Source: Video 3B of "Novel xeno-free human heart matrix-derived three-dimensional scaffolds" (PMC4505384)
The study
The authors make porous 3D scaffolds from decellularized human heart extracellular matrix (ECM), seed them with human cardiac cells, and test how the cells live and function in them, as a possible patch for damaged heart.

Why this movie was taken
It is one of a pair filmed before (Video 3A) and after (Video 3B) adding isoproterenol, a beta-adrenergic agonist. From file order this is the "after" movie; no label in the frames confirms it. The cells are human iPSC-derived cardiomyocytes (iCell) seeded in an ECM scaffold. For these cells the scaffolds were about 0.3 mm thick, made with salt porogen up to 250 µm. Single brightfield view, 40X objective; no fluorescent marker is shown, although the cells carry a red fluorescent protein under the Myh6 promoter. The matching electrode recordings used 1 µM isoproterenol on day 6 at 37°C; whether the movie used exactly these conditions is not stated. Frame interval and scale are not given.

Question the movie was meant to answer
What movement, if any, does the cell-seeded scaffold show after isoproterenol, and with what rhythm and extent?

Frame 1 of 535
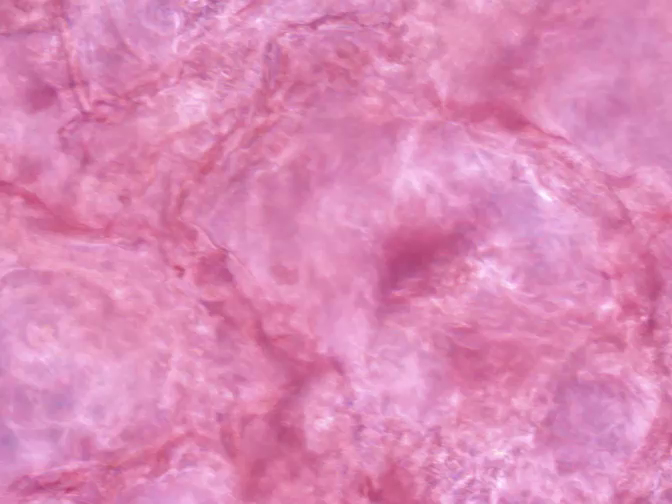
This is a patch of decellularized human heart matrix seeded with iPSC-derived cardiomyocytes, and the cells are its only motor. The matrix is a passive, elastic support of collagen-rich strands and sheets. Here those strands appear as branching, curved walls around paler rounded spaces, which are probably pores left by the salt porogen.

Cardiomyocytes of this type generally fire spontaneously. Each action potential opens L-type calcium channels, calcium released from the sarcoplasmic reticulum activates the myofilaments, and gap junctions pass excitation to neighbouring cells. Cells gripping the matrix through integrins would then pull on it, so a wall that shortens and springs back would report a beat.

Isoproterenol, presumably already added, acts through beta-adrenergic receptors, cAMP and PKA. In other cardiomyocyte preparations it speeds pacemaking and calcium entry, and phosphorylated phospholamban hastens calcium reuptake and so relaxation. Stronger contraction is less certain, because iPSC-derived cells are often immature and their force response can be weak.

In this frame the matrix is continuous and its walls meet at junctions, so local pulls could spread. No cell outlines or striations can be identified with confidence through this thick, unlabelled tissue, and one frame cannot show whether the cells are contracted, relaxed or quiescent. It serves as the positional reference for later movement.

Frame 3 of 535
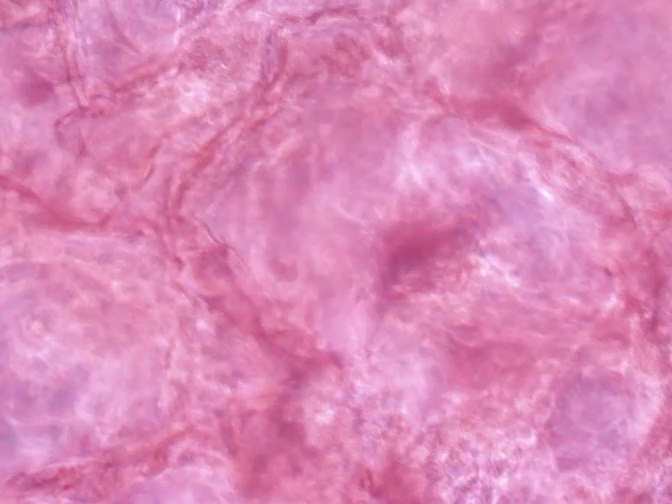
The cardiomyocytes are probably already deforming the matrix. Over these three frames the branching strands left of the large central pore shift outward, away from it. The wall bordering the pore moves somewhat less, and the dense patch inside the pore shifts in the same phase by roughly two thirds as much. The rounded matrix low on the far side of the strands hardly takes part. The whole view also jitters by a few pixels, but that would carry everything equally, so this uneven displacement fits a local pull, or the recoil of one, passing through an elastic network.

Some strand edges become slightly crisper, which video encoding could explain as well as movement in depth.

Underneath, a group of coupled cells is probably shortening or relaxing against its matrix anchors. The displacement alone cannot say which: cells farther out could be pulling the strands, or cells near the pore could be letting them spring back. Whether this is a beat depends on the strands returning and repeating the movement, so isoproterenol's effect on rate cannot yet be judged.

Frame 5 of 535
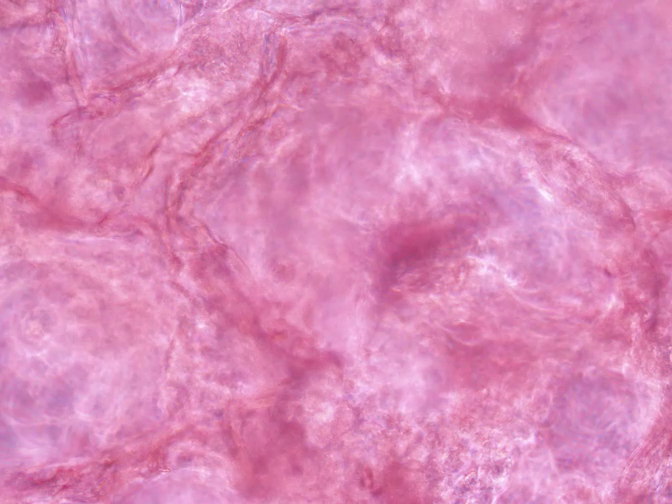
The cardiomyocytes finish this outward movement and then leave the matrix nearly still. The strands beside the central pore complete the last fifth or so of their outward shift by about frame 4 and hold there at frame 5, and the dense patch inside the pore settles with them. No wall has yet swung the other way, so a full contraction-relaxation cycle has not been seen.

Such a pause could mean that cells are holding tension near peak shortening, or that the matrix has recoiled and the cells are resting between action potentials. The movement slowed gradually into the pause, which would suit recoil settling to a resting shape, but with no known frame interval the two cannot be separated. Isoproterenol's effect on rate or relaxation remains untested.

Fine fibre texture now sharpens across the whole scaffold, including where nothing moves, so it reflects video encoding and says nothing about contraction.

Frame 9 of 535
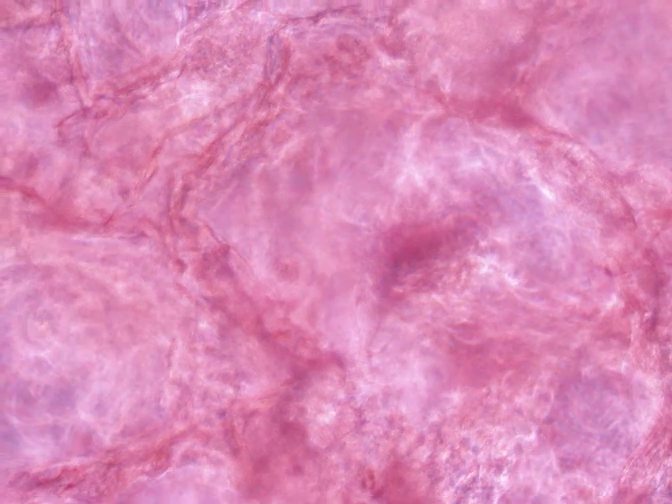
The cardiomyocytes now drive the matrix back: after staying still through frame 8, the strands left of the central pore reverse their earlier outward shift and swing toward the pore by frame 9. More than half of the return happens in that single frame step. The far-left junctions travel most, the wall bordering the pore less, and the dense patch inside the pore moves with them by a smaller amount, while the lower part of the rounded matrix beneath the junctions hardly moves. The reversal is strong evidence against one-way drift and makes a beat more likely, with passive matrix carrying force from cells that cannot themselves be seen.

Its phase is still ambiguous, but the abrupt start after a still period fits a new contraction near or beyond the pore better than relaxation. In that reading the earlier outward shift was recoil, as SERCA cleared calcium and stretched collagen sprang back. Isoproterenol could hasten either step, but one out-and-back excursion without a frame interval gives no rate. A repeat is needed.

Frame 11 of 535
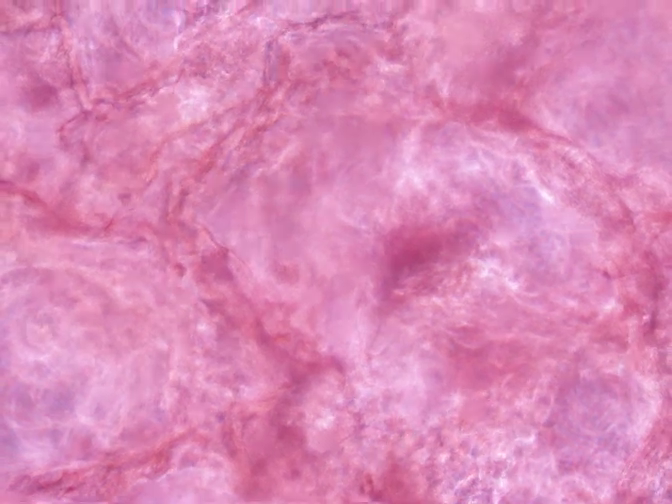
The cardiomyocytes bring the matrix to the far end of its inward swing and begin to let it go. The strands and hooked junction left of the central pore reach their innermost position at frame 10, close to where they stood at frame 1, and by frame 11 have slipped slightly back outward. The dense patch inside the pore peaks and turns with them, so pore contents and pore walls share one mechanical event.

The inward swing therefore lasts only a couple of frames and turns at once, whereas the outward position was held for several. A short, fast stroke followed by release is what a contraction would look like: calcium rises, cross-bridges form, and the matrix starts to recoil as calcium falls. The long outward hold would then be the rest between beats, though no calcium signal confirms this. The pore-lining strands look softer, but texture softens elsewhere too, so this is not evidence of wall tilt.

Two inward extremes, near frames 1 and 10, hint at a cycle of about nine frames. One interval cannot establish rhythm or an isoproterenol effect.

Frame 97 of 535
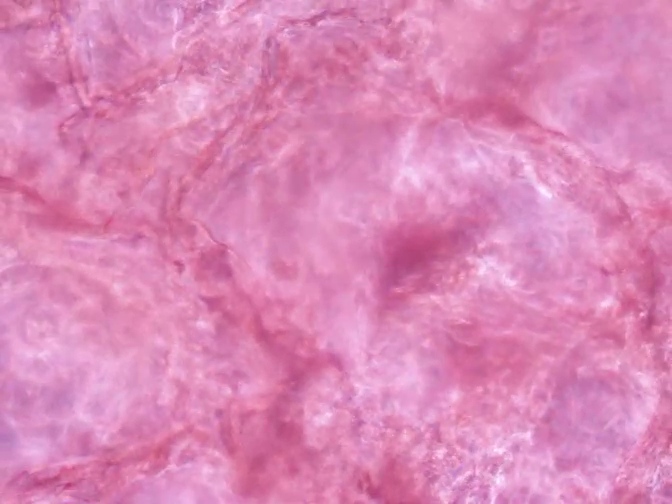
The cardiomyocytes repeat the same mechanical cycle about nine more times between frames 11 and 97, so the earlier excursion was one beat of a steady rhythm, one beat every nine to ten frames. In the latest cycle the strands and hooked junction left of the central pore swing outward between frames 87 and 89, hold there until about frame 94, and snap back toward the pore by 95-96. The dense patch inside the pore beats in the same phase, by roughly two thirds as much.

The matrix converges during the short inward swing: the strands above and left of the pore and the walls on its opposite side all move toward the region around and below it. Convergence, brevity and abrupt onset make the inward swing the likely contraction, and the longer outward hold the rest. Frame 97 resembles frame 11 because both lie near peak shortening; the outward positions near frames 5 and 93 also match, so the collagen network recoils without lasting slack.

A coupled group of cells is probably being paced by repeated action potentials and calcium transients. A thin strand beside the pore wall is dark during the outward rest and fades with each contraction, perhaps by tilting or moving in depth. Whether isoproterenol has quickened the rhythm cannot be judged from this movie alone.

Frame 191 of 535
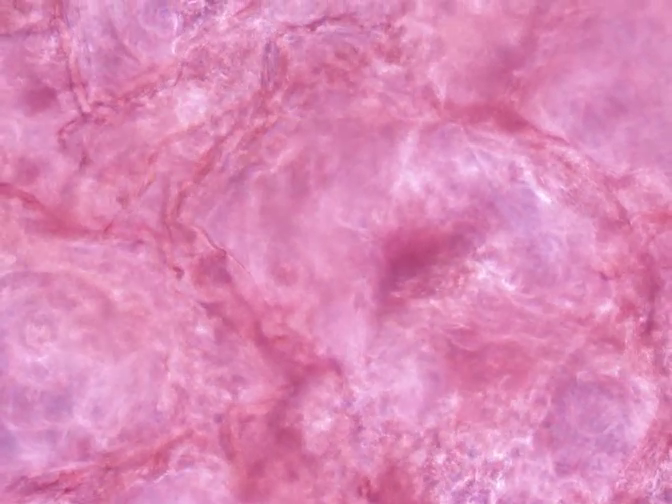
The cardiomyocytes have beaten about ten more times since frame 97, in much the same pattern and at the same spacing, so pacing and force transmission persist without obvious fatigue. In the latest cycle, the strands and hooked junction left of the central pore are fully drawn in at frame 182, spring outward over 183-184, rest through 189 and are pulled in again by 190-191. This again takes nine to ten frames, and the dense patch inside the pore moves in step over a smaller distance. The thin strand beside the pore wall darkens at rest and fades during contraction, as before.

The inward pull is the abrupt stroke here, with most of it done in one frame step, while the outward return is spread over about two. This supports inward as contraction: cross-bridges form quickly as calcium rises, then release more gradually as SERCA clears it and stretched collagen recoils.

At frame 191 the matrix is close to its drawn-in position at frame 97, so each contraction still shortens the network by about the same amount. A steady rhythm fits sustained isoproterenol stimulation, but also ordinary spontaneous beating, so it is not evidence of acceleration.

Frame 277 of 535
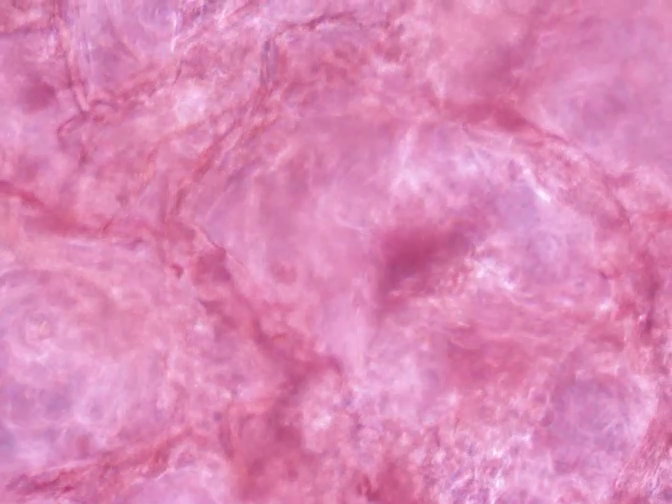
The cardiomyocytes are still cycling through coordinated beats, about nine since frame 191, with no visible loss of force transmission. The matrix left of the central pore is drawn in at frames 267-268, springs outward by 269-270, rests near its outer position through 274, then is pulled in by 275-276 and is still held in at 277. That again takes nine to ten frames. The thin strand beside the pore wall is sharp at rest and fades with each pull, and the dense patch inside the pore beats in step with smaller travel.

The strand junctions reach nearly the same drawn-in position as at frame 191 and spread to the same outer position between beats, so the collagen network is probably loaded within its elastic range and the cells keep their anchorage. Preserved extent, with a clear rest of about half the cycle, implies that calcium release and reuptake still complete each time, without sustained contracture.

Steady beating is compatible with isoproterenol, but acceleration or stronger force cannot be judged from this movie alone.

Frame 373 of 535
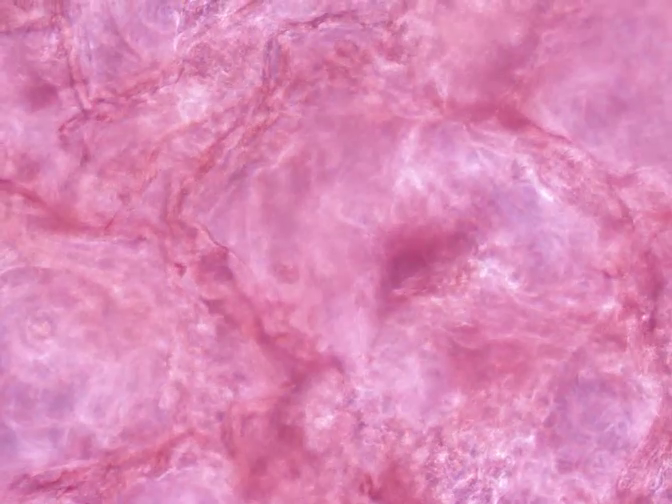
The cardiomyocytes keep beating with essentially the same mechanical pattern, about ten times since frame 277, so excitation and force transmission still persist. Left of the central pore, the matrix is fully drawn in at frame 362, releases over 363-364, rests outward through 365-369, is pulled in again by 370-371 and has begun to release at 372-373. The dense patch inside the pore follows each step over a smaller distance. The drawn-in and resting positions both repeat those of earlier beats, arguing against lasting slack, detachment or contracture.

The thin strand beside the pore wall again darkens at 365-369 and fades as the matrix is drawn in, so local tilt or depth still follows the beat. Most of the inward travel takes one or two frame steps, and the release slightly longer. Fast activation followed by slower calcium clearance and recoil would explain this.

Distant parts of the field start and finish together within a fraction of a frame, as expected if the cells are electrically coupled or if one active group tugs a shared network. Isoproterenol's effect on rate or force remains unresolved here.

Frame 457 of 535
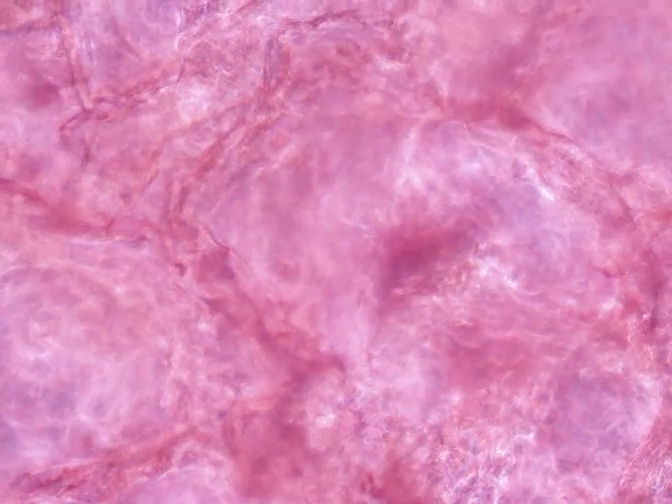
The cardiomyocytes are still beating as a coupled group, about nine times since frame 373, with the same extent and rest position. In the latest beat the hooked junction left of the central pore is drawn in at 447-448, mostly released by 449, at rest through 450-454, half pulled in at 455 and fully in by 456-457. The dense patch inside the pore moves with it over a smaller distance, and the thin strand beside the pore wall again darkens at rest, so the same cells are probably loading the same matrix anchors.

The inward pull still takes about one to two frames and the release about two. Individual beats look more or less abrupt only because so few frames fall on each stroke, so the contraction itself has not changed shape.

Successive contractions remain nine or ten frames apart, averaging about 9.5. Such regularity is what a single dominant pacemaker site driving the network would give, and it is compatible with sustained isoproterenol stimulation or spontaneous pacing. A faster rate or stronger force cannot be shown by this movie alone.

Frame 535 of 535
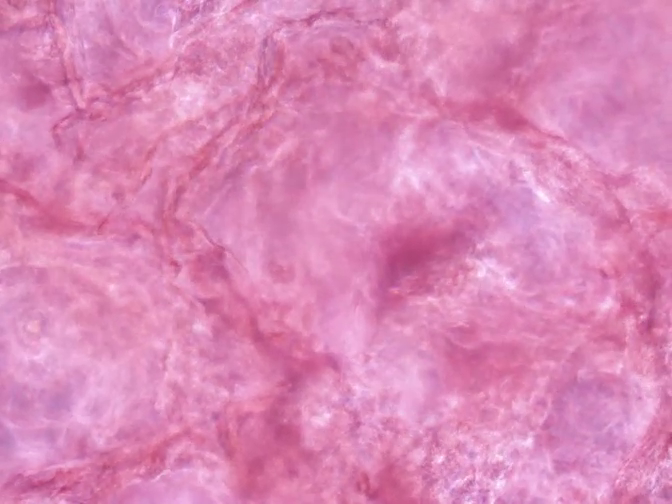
The cardiomyocytes are still beating as the movie ends, about eight times since frame 457, and the last frame catches them relaxing. The hooked junction left of the central pore releases outward at 525, rests through 526-530, is pulled in by 532 and is mostly released again by 534-535. The dense patch beats in step, and the strand beside the pore wall is dark during the outward rest and fades by 532-533. Frame 535 sits outward of frame 457 because the two fall at different phases: late relaxation here, near-peak shortening there.

The movie therefore shows some 57 contractions, one every 9.5 frames, with cycle length varying by less than about one percent. The first and last beats have nearly the same extent, so there is no visible fatigue, contracture or detachment. About half of each cycle is rest, so relaxation is complete before the next beat.

The companion pre-drug movie beats every 16.4 frames with a proportionally longer contraction. If both files run at the same frame rate, the rate here is about 1.7 times higher, as isoproterenol would produce. It shows a different field, however, so greater force cannot be tested.

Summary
The iPSC-derived cardiomyocytes probably act as a coupled, spontaneously paced motor inside passive human heart matrix. In such cells, action potentials trigger calcium release and cross-bridge force; adhesions pass that force to collagen, which recoils as calcium is cleared. The movie shows only the mechanical end of this chain.

The matrix beats from the first frame to the last, some 57 times. In each beat the strands above and left of the central pore, and the walls on its opposite side, are pulled toward the region around and below the pore. They spring back and rest outward for about half the cycle. The movie opens near peak shortening; the matrix relaxes over frames 1-4, contracts again by 10, and repeats this until it ends in late relaxation at 534-535. The dense patch inside the pore beats in step, over roughly two thirds of the distance.

The inward swing is the likely contraction: it is brief, starts faster than it ends, and converges. Extent and resting shape barely change, with no visible fatigue, contracture or detachment.

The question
The seeded scaffold moves rhythmically. Contractions come every 9.5 frames, with cycle length varying by less than about one percent; frames 87-97, 362-373 and 525-535 show this best. Each contraction lasts about three frames at half height. The strands travel up to about one percent of the field width, and the matrix shortens by roughly one percent. Whole-field jitter of similar size hides part of this motion until it is subtracted.

Beats per minute and micrometres cannot be given without frame interval and scale. The companion pre-drug movie, of a different field, contracts every 16.4 frames. If the two files share a frame rate, the post-drug rate is about 1.7 times higher, which fits the expected isoproterenol response; iPSC-derived cardiac constructs elsewhere also beat faster with it (PMC7265390). One field per condition cannot prove that the drug caused it, and force cannot be compared between different fields.

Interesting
1. The motion is uneven: strands and pore roof move most, the dense patch less, and the rounded matrix low beside the strands hardly at all. Cardiomyocytes may be clustered around or below the pore, or stiffness and anchorage may vary. The unevenness is clear, its cause uncertain. Displacement maps combined with Myh6-reporter imaging and local stiffness measurements would separate these.

2. A thin strand beside the pore wall is dark at rest and fades with each contraction. It may tilt or shift in depth, implying three-dimensional pulling. I am confident of the timing but not the cause. Fast volumetric imaging of labelled collagen would test it.

3. Contraction fills about the same share of the cycle in both movies, near 30 percent, so at the faster rhythm contraction and rest shorten together. Faster calcium reuptake through phospholamban phosphorylation could do this, but so could the higher rate alone, and different fields may differ anyway. Calcium imaging of one field before and after the drug, with pacing at a fixed rate, would separate them.

